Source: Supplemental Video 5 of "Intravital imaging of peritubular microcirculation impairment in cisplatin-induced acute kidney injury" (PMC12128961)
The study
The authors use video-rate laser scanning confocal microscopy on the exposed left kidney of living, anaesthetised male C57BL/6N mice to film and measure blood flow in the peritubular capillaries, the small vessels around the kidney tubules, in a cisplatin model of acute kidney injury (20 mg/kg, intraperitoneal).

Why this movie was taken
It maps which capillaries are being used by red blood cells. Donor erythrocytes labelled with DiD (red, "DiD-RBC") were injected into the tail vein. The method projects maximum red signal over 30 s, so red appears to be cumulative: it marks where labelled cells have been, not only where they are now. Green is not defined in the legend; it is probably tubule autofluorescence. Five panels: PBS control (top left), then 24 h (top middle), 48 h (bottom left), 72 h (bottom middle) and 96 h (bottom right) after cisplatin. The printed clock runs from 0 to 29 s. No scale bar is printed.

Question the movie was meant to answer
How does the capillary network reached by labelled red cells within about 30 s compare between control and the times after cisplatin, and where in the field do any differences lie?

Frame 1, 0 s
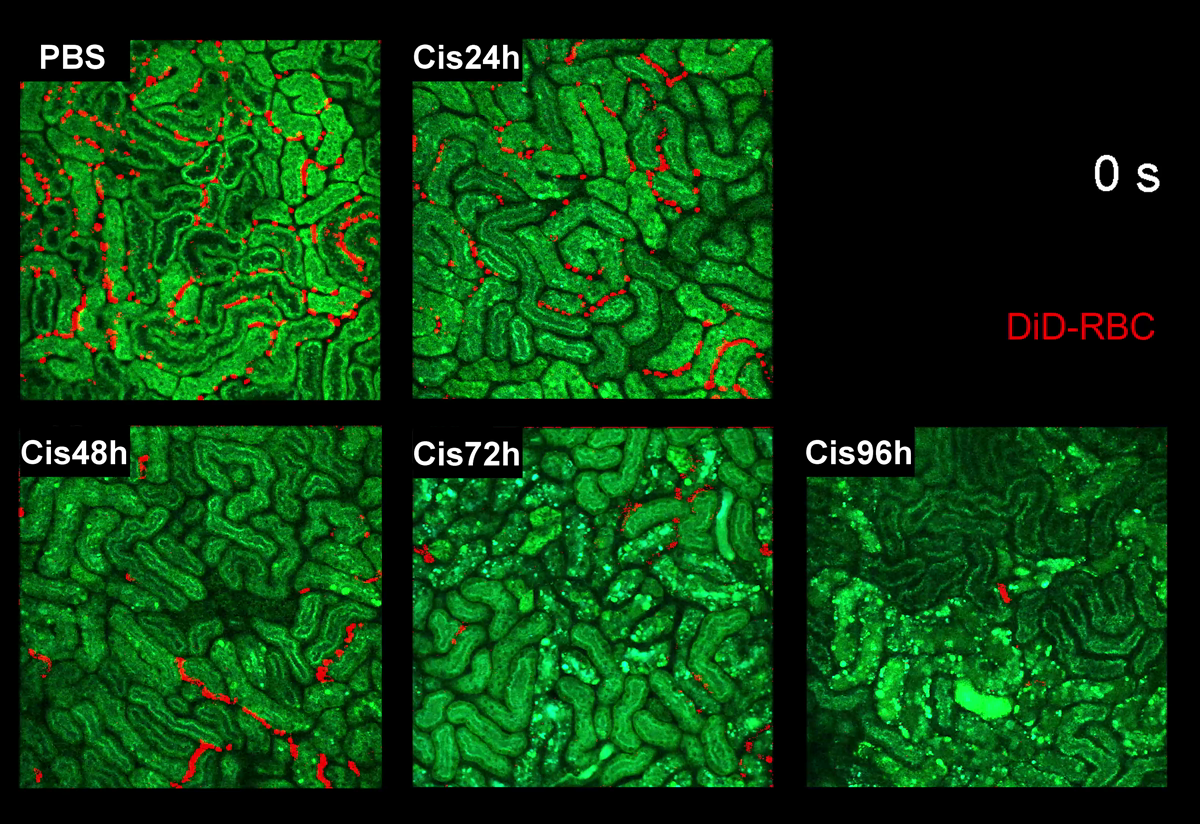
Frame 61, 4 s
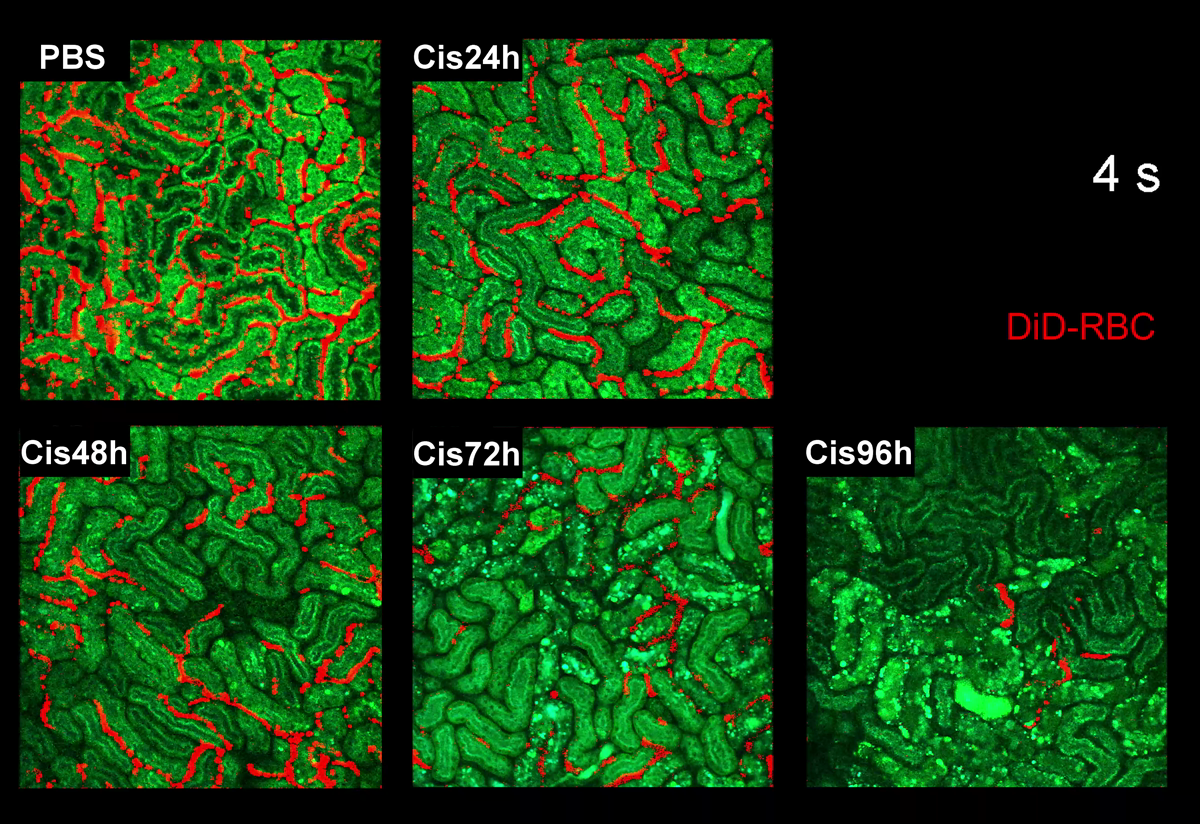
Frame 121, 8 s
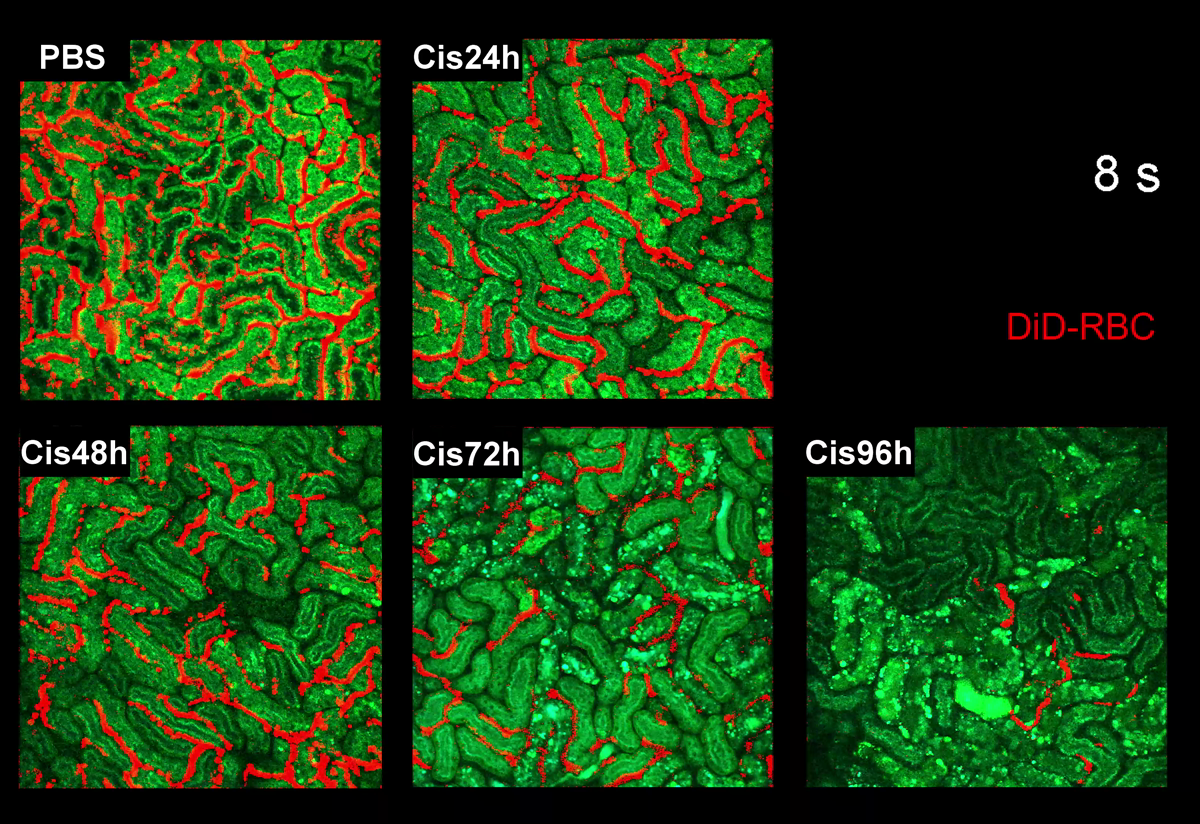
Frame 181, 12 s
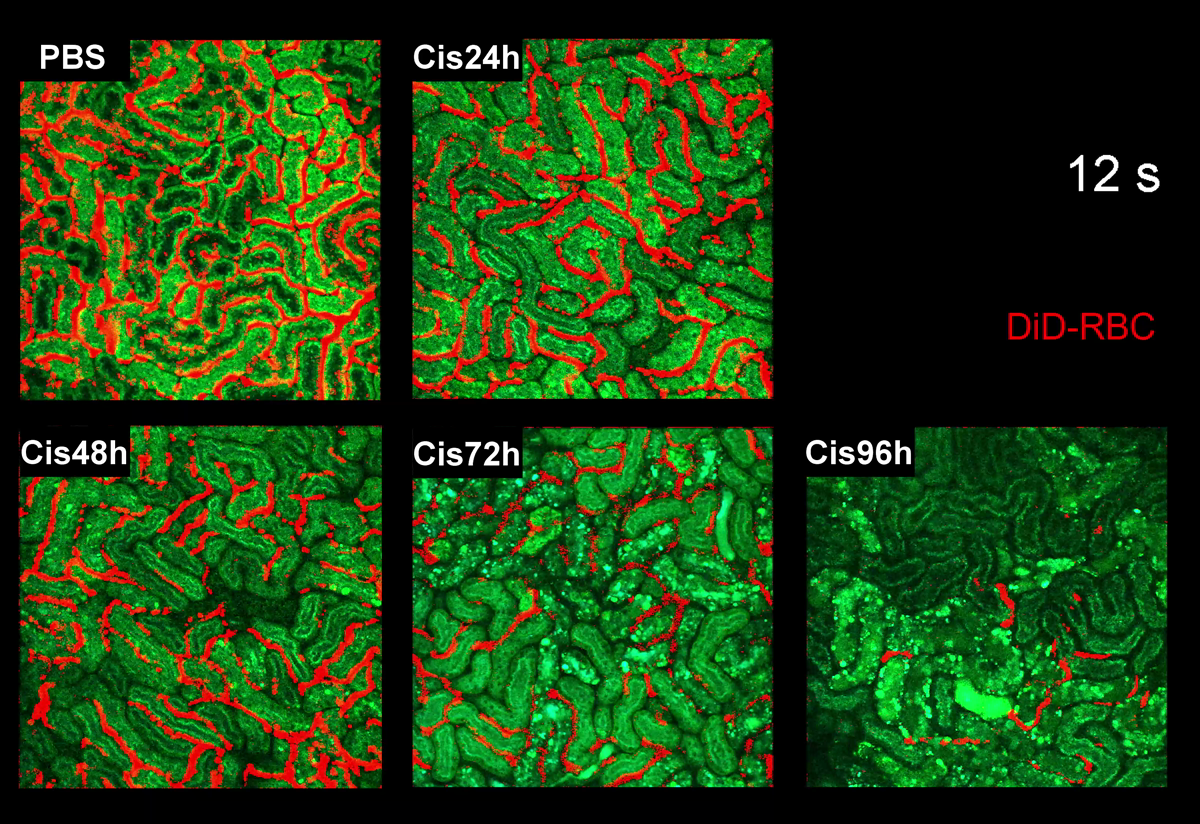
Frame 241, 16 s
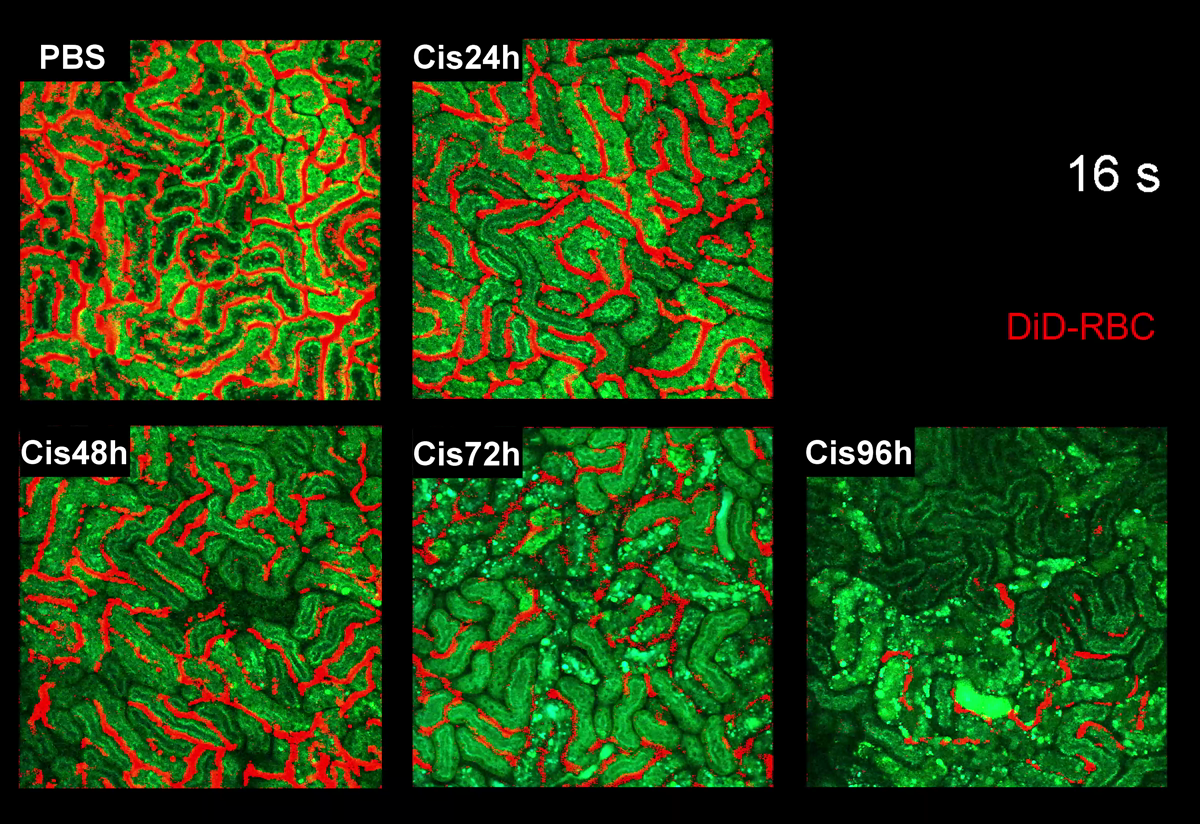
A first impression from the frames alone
Red-cell supply and visible tubule injury are mismatched at 96 h. Seen: labelled cells keep adding routes around the globule-filled and cast-like tubules, while a large continuous territory of dim tubules with preserved outlines gains almost nothing in 29 s. Known: peritubular capillaries near one another often share efferent supply, and S1 and S2 segments differ in autofluorescence. Inference: this territory may be a supply unit with shut-down inflow or high local resistance, whose tubules have low transport load or have not yet broken down. Alternatively, it may be a different tubule segment. If local damage closed capillaries, the opposite pattern would be expected.

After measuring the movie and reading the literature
Blood spares intact-looking tubules at 96 hours
In the single 96-hour kidney field filmed here, labelled red cells kept passing around visibly damaged tubules but almost never entered a large neighbouring patch of dim, intact-looking tubules; the authors already report this pattern as flow lost around the first (S1) and kept around the second (S2) segment of the proximal tubule.

Peritubular capillaries wrap the kidney tubules, and cisplatin injures the proximal tubule. One might expect capillaries to fail first where tubules look worst. In the one 96 h field of this movie the reader saw the reverse, and the pixels agree. Over 29 s, labelled cells marked 6.7% of the area around the globule-filled and cast-like tubules and 8.5% of the lower-right bright tubules, but 0.11% of the large dim territory with preserved outlines, which stopped gaining at about 6 s. The background is static and edge contrast matches. The PBS, 24, 48 and 72 h panels show no such rise with brightness.

The pattern is not a rule tubule by tubule. Two of four bright regions are nearly empty, and one of two dim regions is reached. Regions were drawn by hand, and four of five shift tests give p of 0.05 or more, since the field holds only a few patches.

The paper already reports the pattern. It assigns bright tubules to S2 and dim ones to S1 by filtered-dextran timing and OAT1 antibody, and says flow is preserved near S2 and lost near S1. It cites this same field, Cis96 in Fig. 3A. That sentence places microcirculation near low-autofluorescence S1, which read literally contradicts the image and is probably a slip. None of the five main figures plots perfusion by segment.

So the reader's fallback, a different tubule segment, is the published explanation and the best supported, at about 0.5. It could not be tested here: this field has no segment marker and no movie labels arterioles. The reader's preferred supply unit remains possible at about 0.35, from the exceptions in this field and the island-like filling in Supplemental Fig. 2A. Low transport load is untested, and preserved outline does not prove health: several S1 tubules in Video 2 held tracer at three hours.

None of the five other movies gave a clear quantitative repeat. In Video 2, vessels near granular tubules filled slightly earlier (88% versus 74% by 17 s), but nearly all measured vessels filled by 28 s. In Video 1 granule density did not predict filling at 96 h and was reversed at 72 h. Video 9 was reversed in a different channel; Videos 3 and 4 were not measured. Empty of labelled cells may mean slow, not closed (inference).

Verdict: real in one field, already in the source paper. What remains is a caveat about how strict its segment rule is. FCR by segment across the 22 Cis96 values of Fig. 3C would settle that.

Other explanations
1. A vascular supply unit with little inflow, edge only partly matching segments (about 0.35). For: red is clustered by position and crosses tubule type at left and right; Supplemental Fig. 2A wide view shows island-like perfused patches. Against: segments are also grouped in space; no arteriole label, so untested.
2. Few, slow labelled cells sampled for 29 s make slow vessels look empty (contributes, about 0.5; not exclusive). For: panel coverage still rising late; median 96 h cell velocity is far below PBS, roughly 90 versus 580 um/s read from Fig. 2C; late dextran filling. Against: the dim region is flat from 6 s.
3. Drift, gross defocus or bleed-through (under 0.05). Against: static background, matched edge contrast, and baseline autofluorescence is removed in Methods, which would favour the opposite pattern.
4. Dim tubules spared by low transport load (under 0.1). Untested. The paper cites S1 cells as most cisplatin-sensitive in vitro, and several S1 tubules held TMR tracer at 3 h in Video 2, so preserved outline does not prove health.

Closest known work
Nearest: PMC12128961 (source, opened). Same field, same pattern, same segment explanation. What is left: no per-segment number and no mention of exceptions; this is a caveat, not a new finding.
PMC5743021 (passages opened): cisplatin lowers renal microvascular velocity and blood flow in vivo; no pairing with tubule segments in the passages read.
PMC8947765 (passages opened): pericyte constriction blocks descending vasa recta and cortical peritubular capillaries after ischaemia; possible mechanism, different injury.
PMC13673365 (not opened, abstract opening only): review of renal microcirculation in acute kidney injury.

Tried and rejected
Drift, splicing, gross defocus: not the cause. Brightness effect in other panels: absent or reversed, so not a general display effect. Measurements against my reading: regional exceptions; four of five shift tests at p 0.05 or above; Video 1 96 h flat and 72 h reversed; Video 9 reversed; Video 2 difference small and not graded. Limits: the granule metric may count lumenal debris as well as S2 cytoplasm, was not checked against OAT1, and at 96 h in the main movie it gave quartiles 0.23, 2.31, 5.90, 5.27%, so it can find the visible case. Regions were drawn by hand after seeing the red tracks, so their contrasts are descriptive.

